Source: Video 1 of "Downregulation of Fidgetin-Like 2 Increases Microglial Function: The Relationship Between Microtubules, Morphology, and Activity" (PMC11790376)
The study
The authors ask what fidgetin-like 2 (FL2), a microtubule-severing enzyme, does in microglia, the resident immune cells of the central nervous system. They lower FL2 in cultured cells with siRNA carried in nanoparticles and examine cell shape, movement, phagocytosis and cytokine release.

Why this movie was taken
It is the control of a basal motility assay, with no added chemical cue. Primary microglia from 2-day-old Sprague-Dawley rats, on plastic 24-well plates, received only PBS (the vehicle); companion movies show cells given control siRNA or FL2 siRNA nanoparticles. Imaging began 24 h after treatment. One region of interest near the middle of a well is shown as a single greyscale panel, transmitted light with a phase-contrast appearance, no fluorescent marker. 10X magnification, one image every 10 min for 6 h (37 frames, played at 3 frames per second). The paper stabilised its image sequences against drift and tracked cell somas. No clock or scale bar is printed.

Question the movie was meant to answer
How, and how much, do control microglia move and change shape over 6 h without a directing stimulus?

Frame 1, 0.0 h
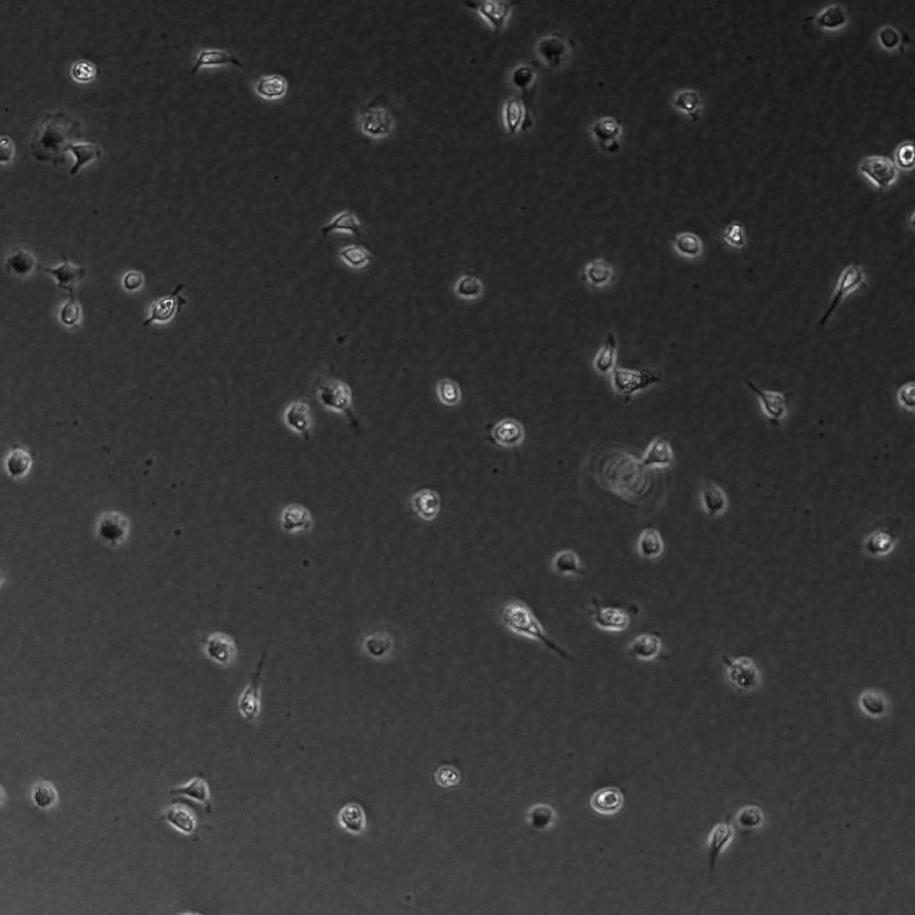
These are primary rat microglia, the brain's resident macrophages, crawling on bare plastic without neurons, astrocytes or an added attractant. In general, microglia migrate by pushing out actin-rich lamellipodia, gripping the substrate, and pulling the cell body and rear forward with actomyosin. Microtubules help to steady the cell's polarity, carry cargo and restrain contractility, so a severing enzyme such as FL2 could plausibly alter both shape and movement. Here the cells received only PBS, so the movie sets the baseline: how far they wander and how often they remodel with FL2 left at its normal level.

At the start the population is sparse and mixed, with most cells separate and a few touching in pairs. Many are compact and rounded with bright phase halos, which suggests thick, weakly spread bodies. Others are polarised, with a teardrop body drawn into one long, thin process, while some are triangular or have ruffled, dark, thin margins, and one near the upper left is spread very flat. None shows the finely branched form of surveying microglia in the brain, as is usual in such cultures. Granules and vacuole-like inclusions in several bodies probably include phagolysosomes. A single frame cannot show whether a long process leads or trails, or whether the round cells are resting, between steps or dying.

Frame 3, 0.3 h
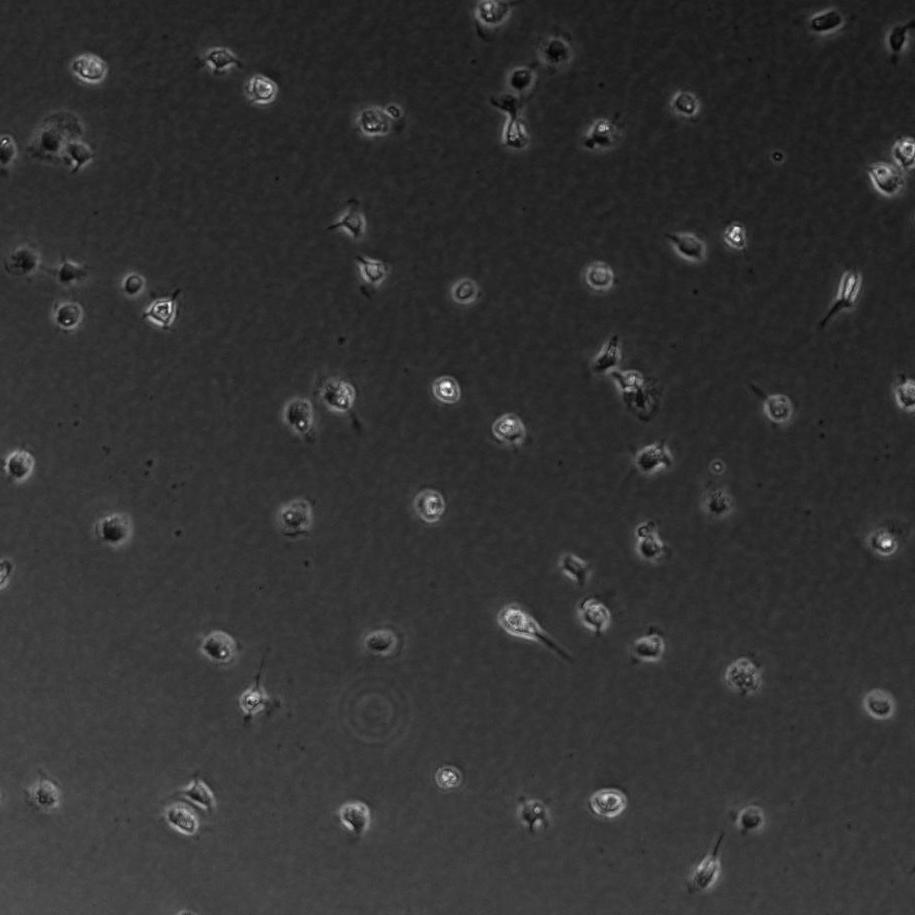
Without any directing cue, the microglia remodel their edges faster than they travel: within 20 min many have changed outline, while most somas have moved less than a body length. Such quick turnover of protrusions probably reflects actin assembly and retraction, with contractility resetting the shape. In one touching pair near the centre, the dark, ruffled margin of one cell swings from its outer side to below the body, so its front is not fixed.

One spindle cell at the lower right helps with the question of leading versus trailing processes. Its body advanced in the direction its thin process had pointed, and it now carries a tail behind, so that process led. The large teardrop cell barely moved and kept its long process, so its polarised shape alone does not mean migration.

Several compact cells put out short processes, suggesting they were between steps rather than dying. Others stay round and nearly fixed.

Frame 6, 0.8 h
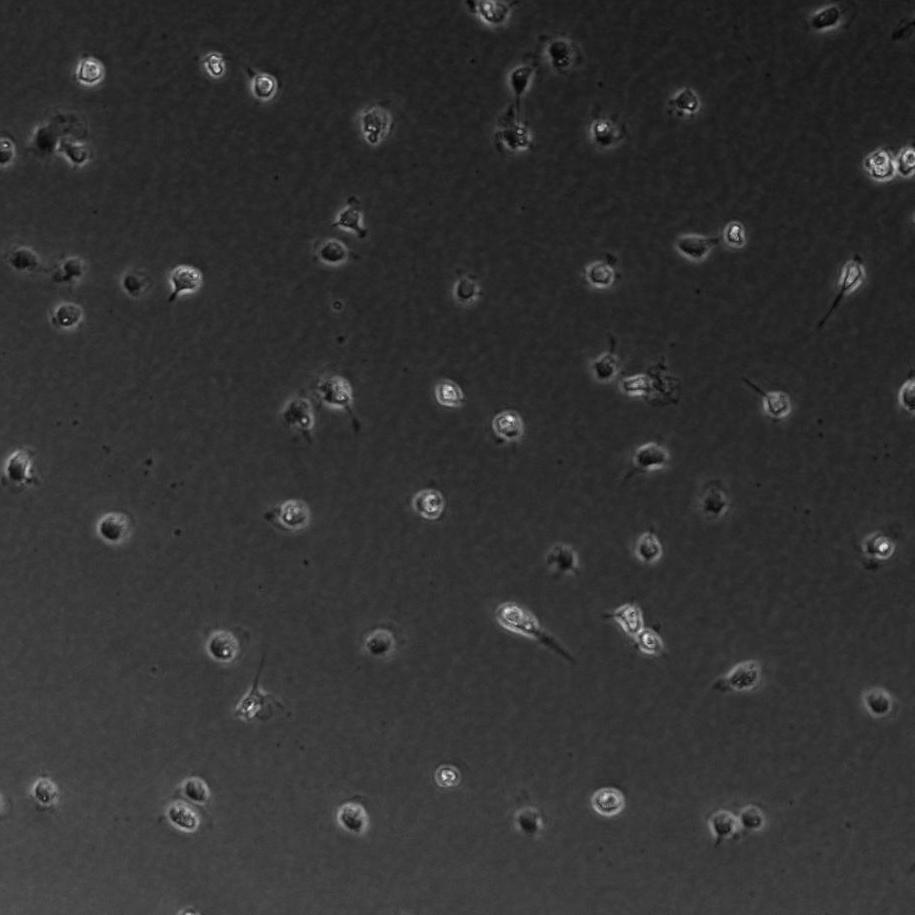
The microglia move in short bursts between long pauses, and steps of a body length or more now appear. One cell beside the large teardrop spreads a thin, fan-like lamella toward its neighbour, then its body follows until the two touch within 10 min, in the usual order of actin-driven protrusion followed by contractile pulling. An upper-central cell stretches a process sideways, then jumps more than a body length and rounds up.

The lower-right spindle cell now reverses. The tail it left on its first run shortens, and the body moves back along that line to stop beside the compact neighbour where it began. Front and rear have probably swapped ends on one axis, so the excursion cancels out. Near the top left, another spindle cell withdraws both processes and rounds up.

In the central pair, the ruffled margin swings again, to the far side, with little body movement. The teardrop and several round cells hold position. New contacts could reflect attraction or chance encounters; this interval cannot separate them.

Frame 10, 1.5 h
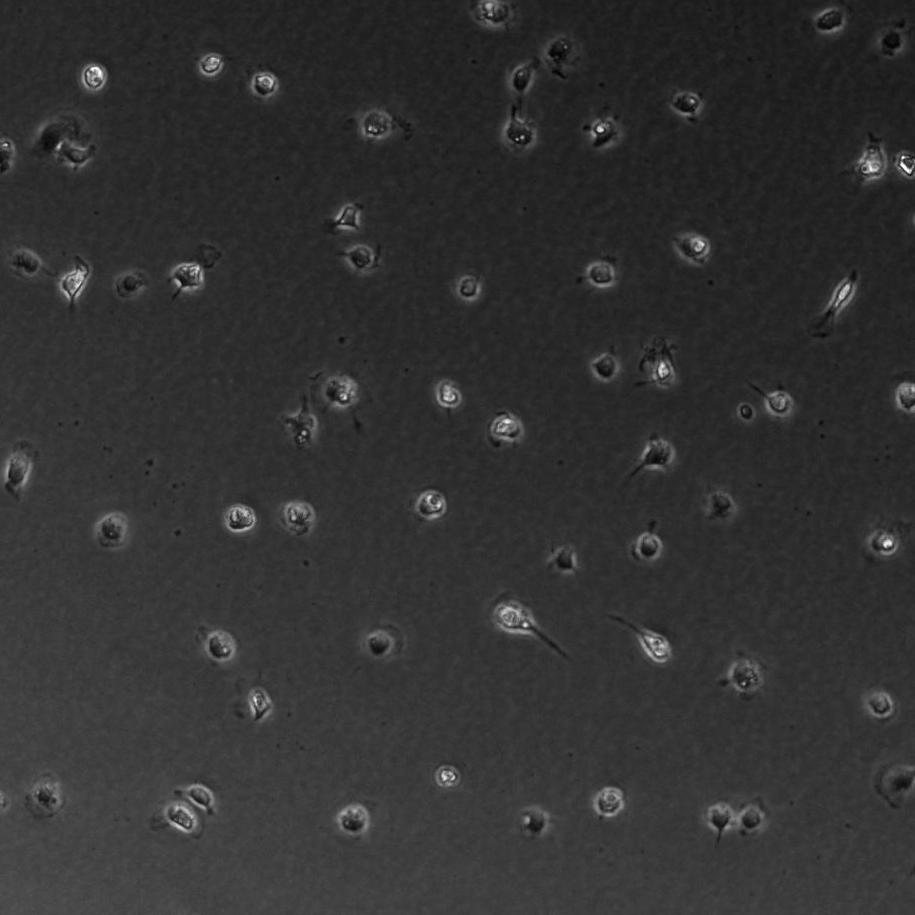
Contact between microglia now sometimes ends with two bodies becoming one outline, which may be engulfment. Near the upper right, a dark cell with a process pointing at a small, bright, rounded neighbour covers it within 10 min. By 1.5 h only one cell is visible, with a bright, rounded inclusion inside. Microglia clear dying cells this way, so phagocytosis is plausible, but without a membrane or death marker, overlap remains possible. The touching pair beside the large teardrop also resolves into one teardrop-shaped cell with a long process. At left, a dark cell rounds up and brightens by 1.2 h, and by 1.5 h it and the cell below it form one angular body at its site. Engulfment, fusion or overlap would fit both.

The right-hand spindle cell fans out the tip of its long process, and its body begins to slide that way, so here the process becomes the front. Several compact cells flatten into angular shapes, one extending a broad lamella, while the ruffled central cell shifts its margin again and the large teardrop stays put. A rounded cell that appears abruptly at mid-left probably settled or drifted in from the medium, since its neighbour shows no preceding division.

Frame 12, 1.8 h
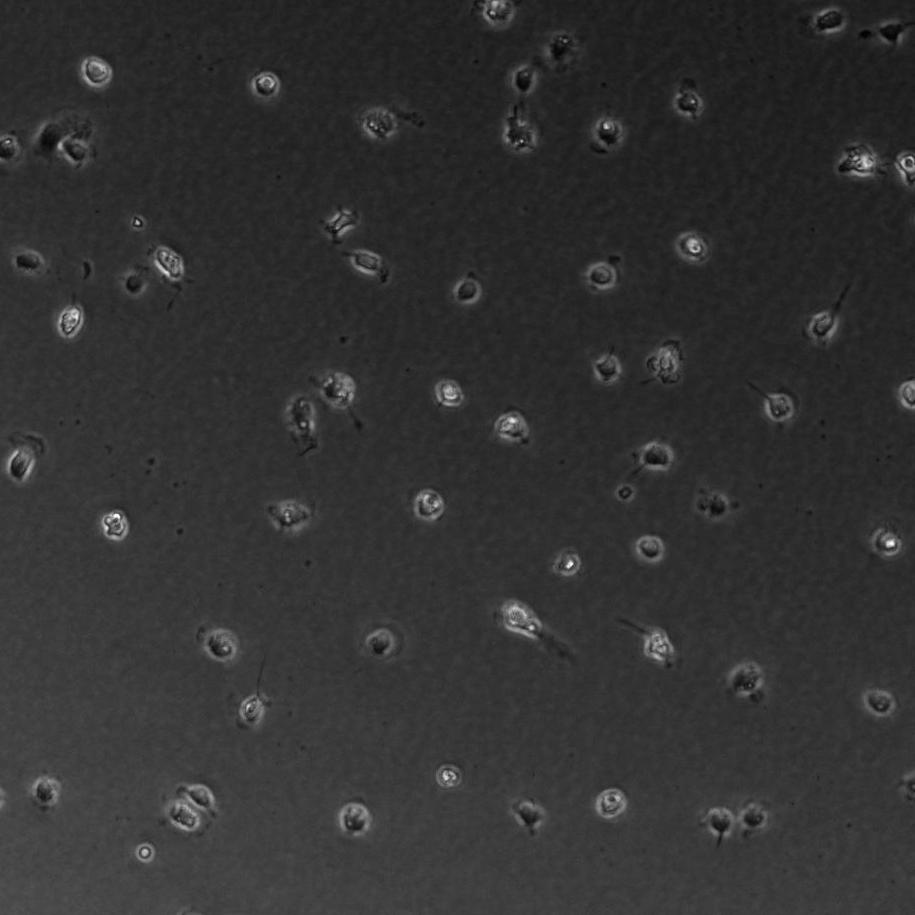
The microglia that travel now do so by front extension followed by a quick pull on the cell body, and polarity still flips easily. The right-hand spindle cell slides its body about a body length into the fan it had spread, within 10 min, then pauses with a thin tail behind. At left, the joined body withdraws to the lower cell's site as a single bright cell, and only a dark crescent marks where the upper cell stood. The upper cell was probably engulfed or lost, and the crescent may be a firmly attached piece of its margin.

Nearby, another cell withdraws a broad lamella and elongates the other way. One flattened cell at mid-left contracts into a bright, lobed body while another spreads angular edges, so shape change is not synchronised. The large teardrop holds position, though its process broadens.

Several bright round cells appear or vanish within one frame, so they are probably loosely attached or floating. The top-left cell that had rounded up also vanishes, out of reach of any neighbour, leaving only dark specks, so adherent cells can be lost too. The upper-right inclusion stays inside its cell, which favours uptake over detachment there without proving it.

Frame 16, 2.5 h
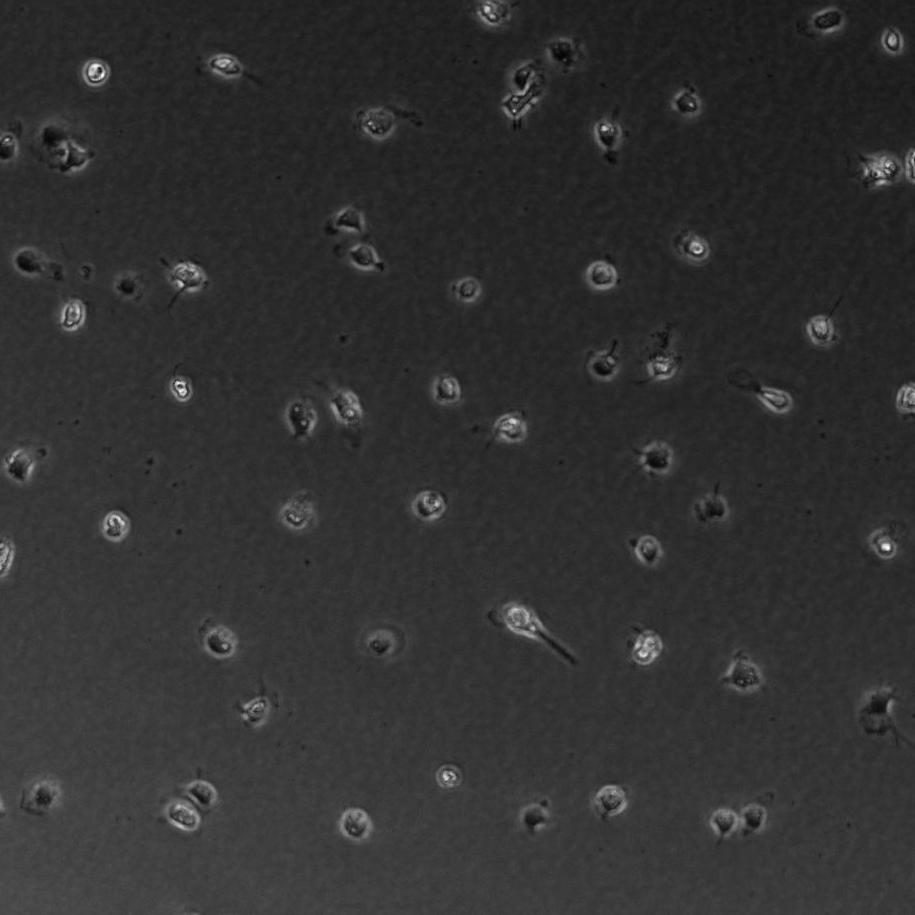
The microglia keep alternating between rest and movement, and being round clearly need not mean being inactive or dying. A compact cell near the top left, still for the previous hour or so, polarised and shifted most of a body length within 10 min toward the place its vanished neighbour had held, leaving a thin tail, then slowed. That speed probably reflects a sudden break of symmetry in actomyosin contraction. Roundness can end differently: an isolated cell above the large teardrop, already compact and bright, turns granular at 2.0 h and is gone by 2.2 h, so it probably died or detached.

A second thin-tailed cell, near the right-hand spindle cell, almost withdraws its process, then within 10 min rebuilds one the same way, now ending in a broad fan. Some polarity memory, perhaps in the microtubules, may survive retraction. The right-hand spindle cell itself stays where it stopped. The large teardrop forms a lamella at its blunt end and narrows its process, but its body stays put.

The dark crescent persists, and the dark cell on its far side now reaches toward it. At the right edge, a flat cell meets a rounded one and only the spread outline remains; engulfment, overlap or detachment would all fit.

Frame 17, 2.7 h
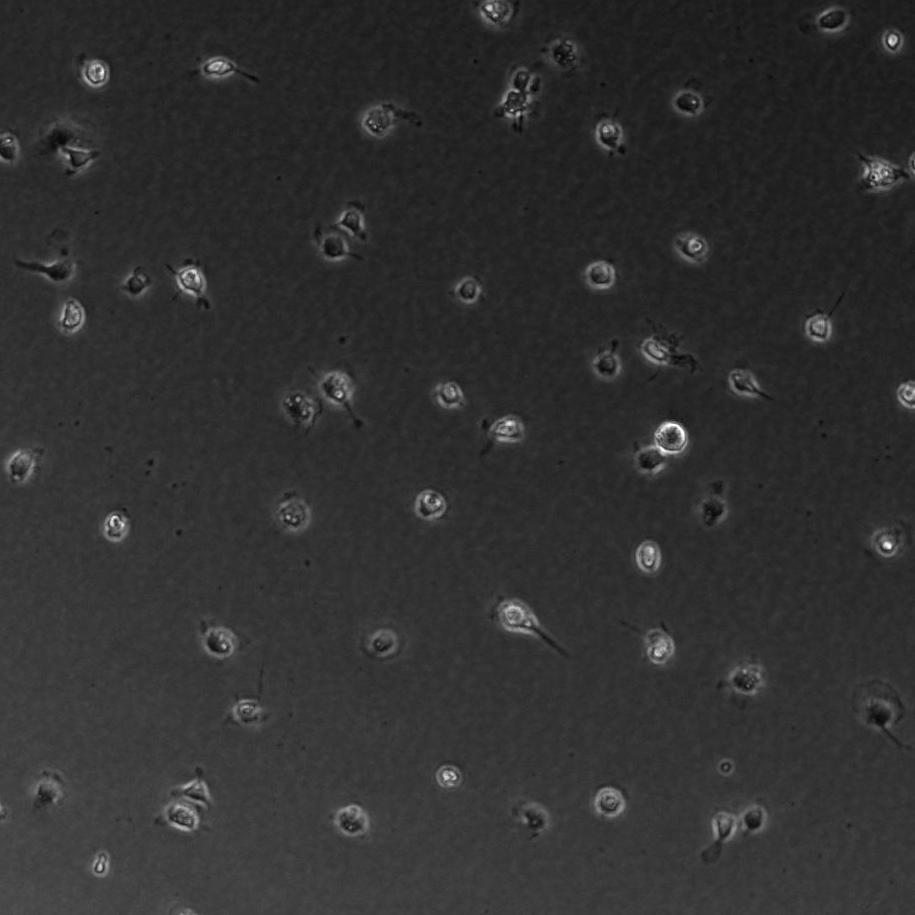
The microglia repeat their migration cycle without any guiding cue, and a second cell now follows the same order as the right-hand spindle cell did earlier. The thin-tailed cell near that spindle slides its body about two-thirds of a body length into the fan it had just rebuilt, leaving a thin tail at its old position. Fan first and body second is therefore shared between cells; the spindle cell itself has not moved on since its own step.

At left, the dark cell that had reached toward the crescent moves there and trails a long tail. The crescent is no longer separate, so it was probably covered or taken up, though it may have detached.

At the lower right, an angular cell opens a broad lamella opposite a thin tail. The ruffled central cell extends its margin sideways, while the large teardrop loses its blunt-end lamella without advancing.

A large, bright, round cell appears beside a dark neighbour that keeps its size, so it more likely settled from the medium than arose by division.

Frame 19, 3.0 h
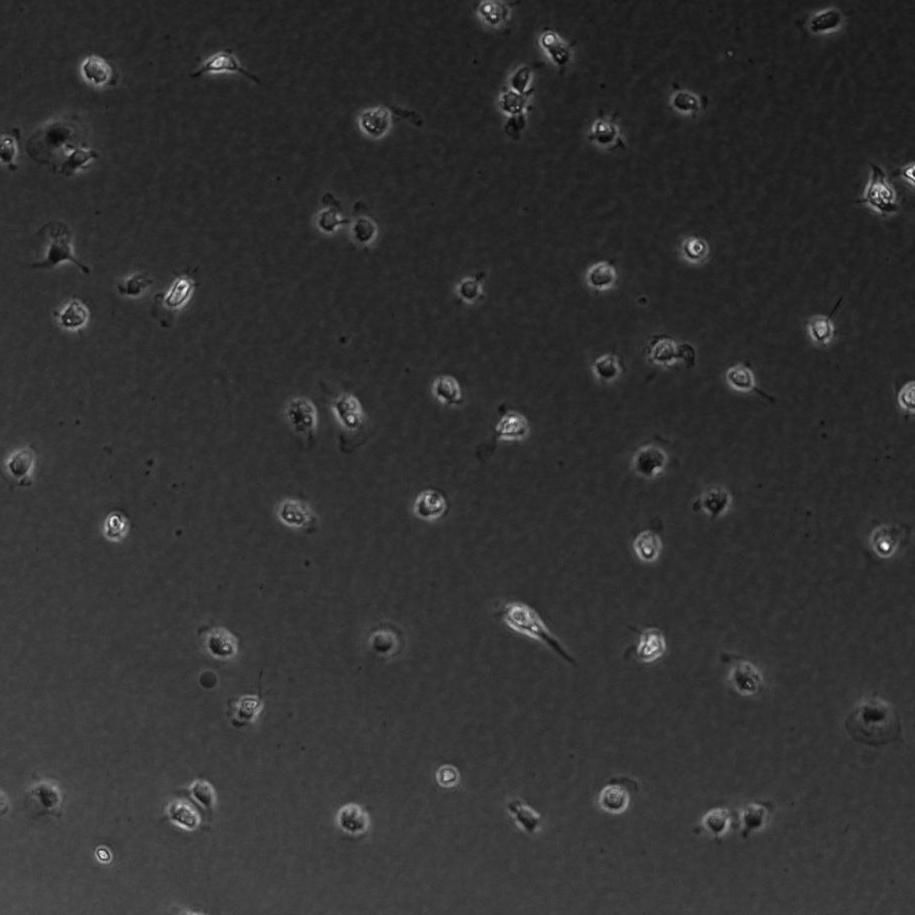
The microglia form and lose polarity faster than they commit to travel. The lower-right cell with a broad lamella and opposing tail does not advance: the lamella narrows, the tail disappears, and by 3.0 h the cell is a flat disc. Protrusion has become roughly even around the edge, probably because rear contractility dropped. The ruffled central cell goes the other way, withdrawing most of its lacy margin into one lobe.

One cell in the central-left pair does commit. Its body stays put for 10 min, then slides almost a body length along its thin process within the next 10, with a thin lamella now ahead. At left, the dark cell that had moved to the crescent's site shifts off it, opening a ruffled lamella ahead of two trailing tails.

The large, bright, round cell is gone within 10 min and its neighbour has not enlarged, so detachment is likelier than engulfment. A smaller bright cell likewise touches another microglial cell only briefly, supporting loosely attached or floating cells. In the chain of cells near the top, a dark cell carries a new bright, rounded body by 3.0 h; uptake, attachment or a swollen vacuole would fit.

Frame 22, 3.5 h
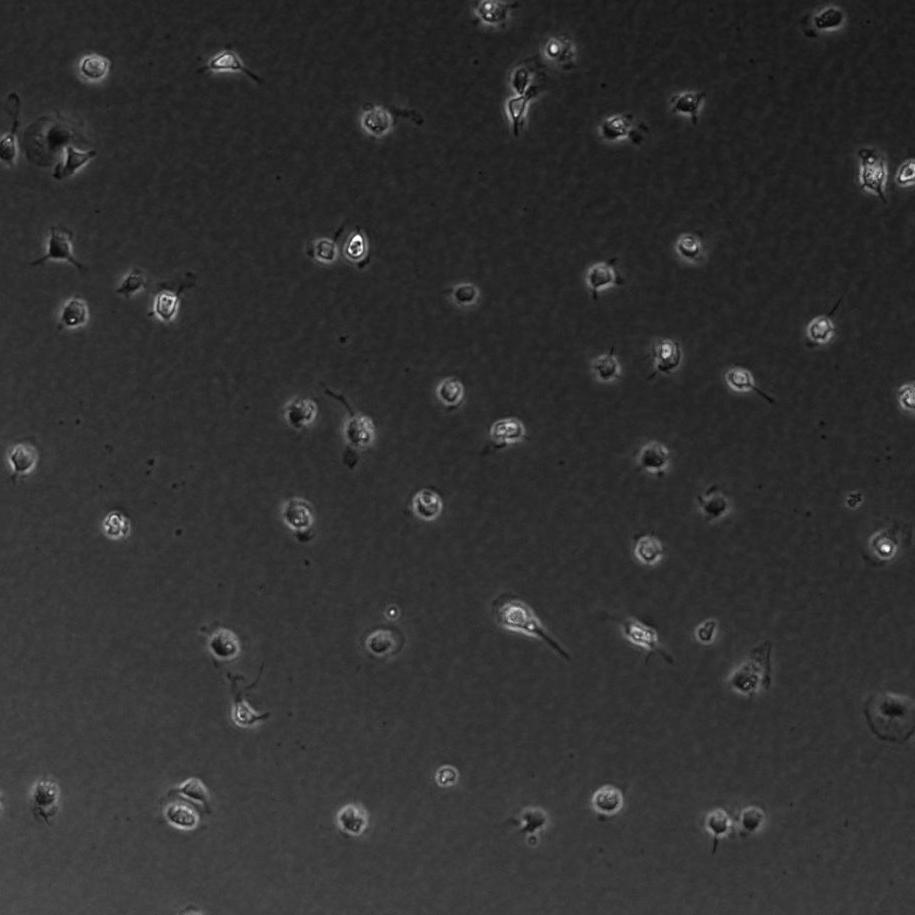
The microglia still spend far more effort on changing shape than on travelling. The cell in the central-left pair that had committed advances again: its body follows the thin lamella ahead while a long tail stays stretched from the old position. It then slows with the tail still attached, so rear release probably limits its stride. The right-hand spindle cell and the thin-tailed cell near it keep their processes but do not travel.

The lower-right disc draws out a long tail within 10 min, shortens it, and is flat again by 3.5 h, slightly displaced. Its disc shape is thus a brief state, as fast-switching contractility would produce. In the upper pair, one dark cell apparently rounds into a bright body, shifts and swings back; it has probably loosened its adhesion, though a loose cell taken up or attached would also fit, and no division follows.

The bright body in the top chain now lies within its host's outline and stays there, unlike the loose cells, so uptake becomes likelier. A lower-left cell extends a forked process toward its neighbour without moving its body, which could be exploration or chance. The large teardrop regrows its blunt-end lamella in place. Small bodies appear and vanish, again fitting loosely attached cells or debris.

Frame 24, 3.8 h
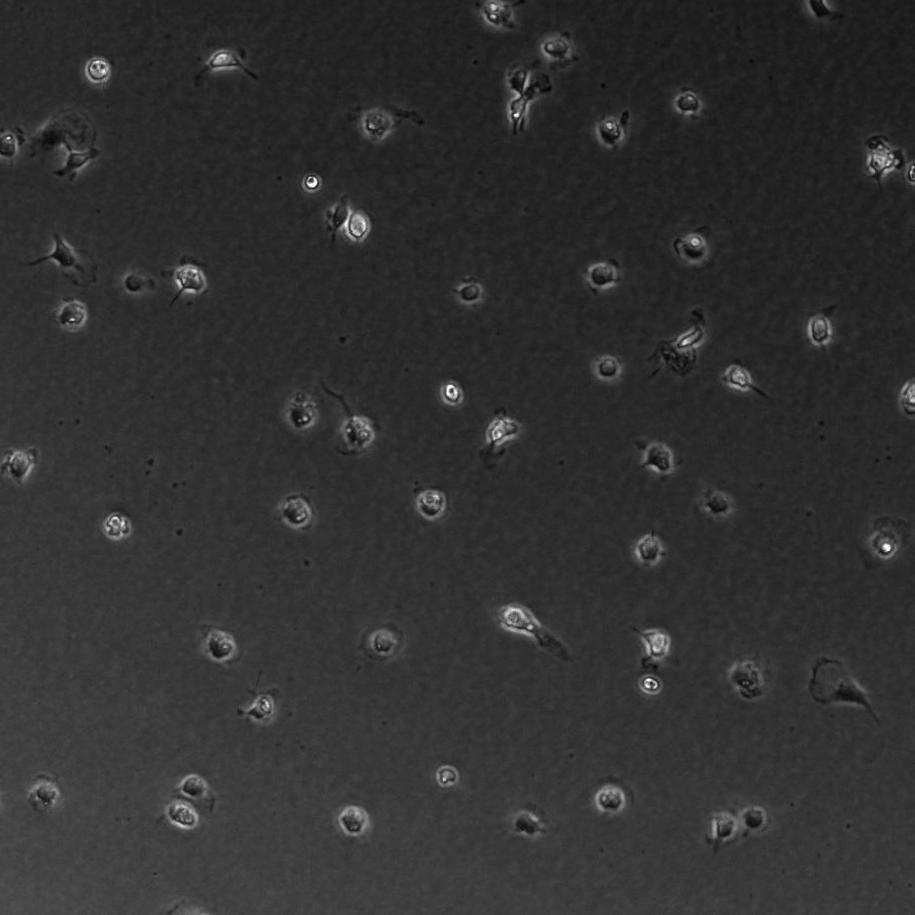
Broad, unpolarised spreading proves to be a starting point for travel as well as a pause. The lower-right disc breaks symmetry within 10 min, drawing one side into a tail, then advances roughly a body length the opposite way behind a wide front. Contractility probably became confined to the rear while actin assembly kept the front open.

The right-hand cell of the left pair moves about a body length back along its thin process within 10 min, regaining the place it left around 3.0 h, then stops with a tail behind. The ruffled central cell abruptly stretches out of its lacy margin, which stays spread behind it as a flat patch; firm adhesion may be holding it.

The cell with the long attached tail withdraws its leading lamella and stalls, so weak protrusion as well as slow rear release may limit its stride. The forked process retracts without contact, and its cell shifts slightly toward where it had reached. The bright body in the top-chain cell has shrunk to less than a third of its area since 3.3 h, as a digesting phagosome could, although a shrinking vacuole or a change in focus would look similar. The large teardrop broadens its process but stays put.

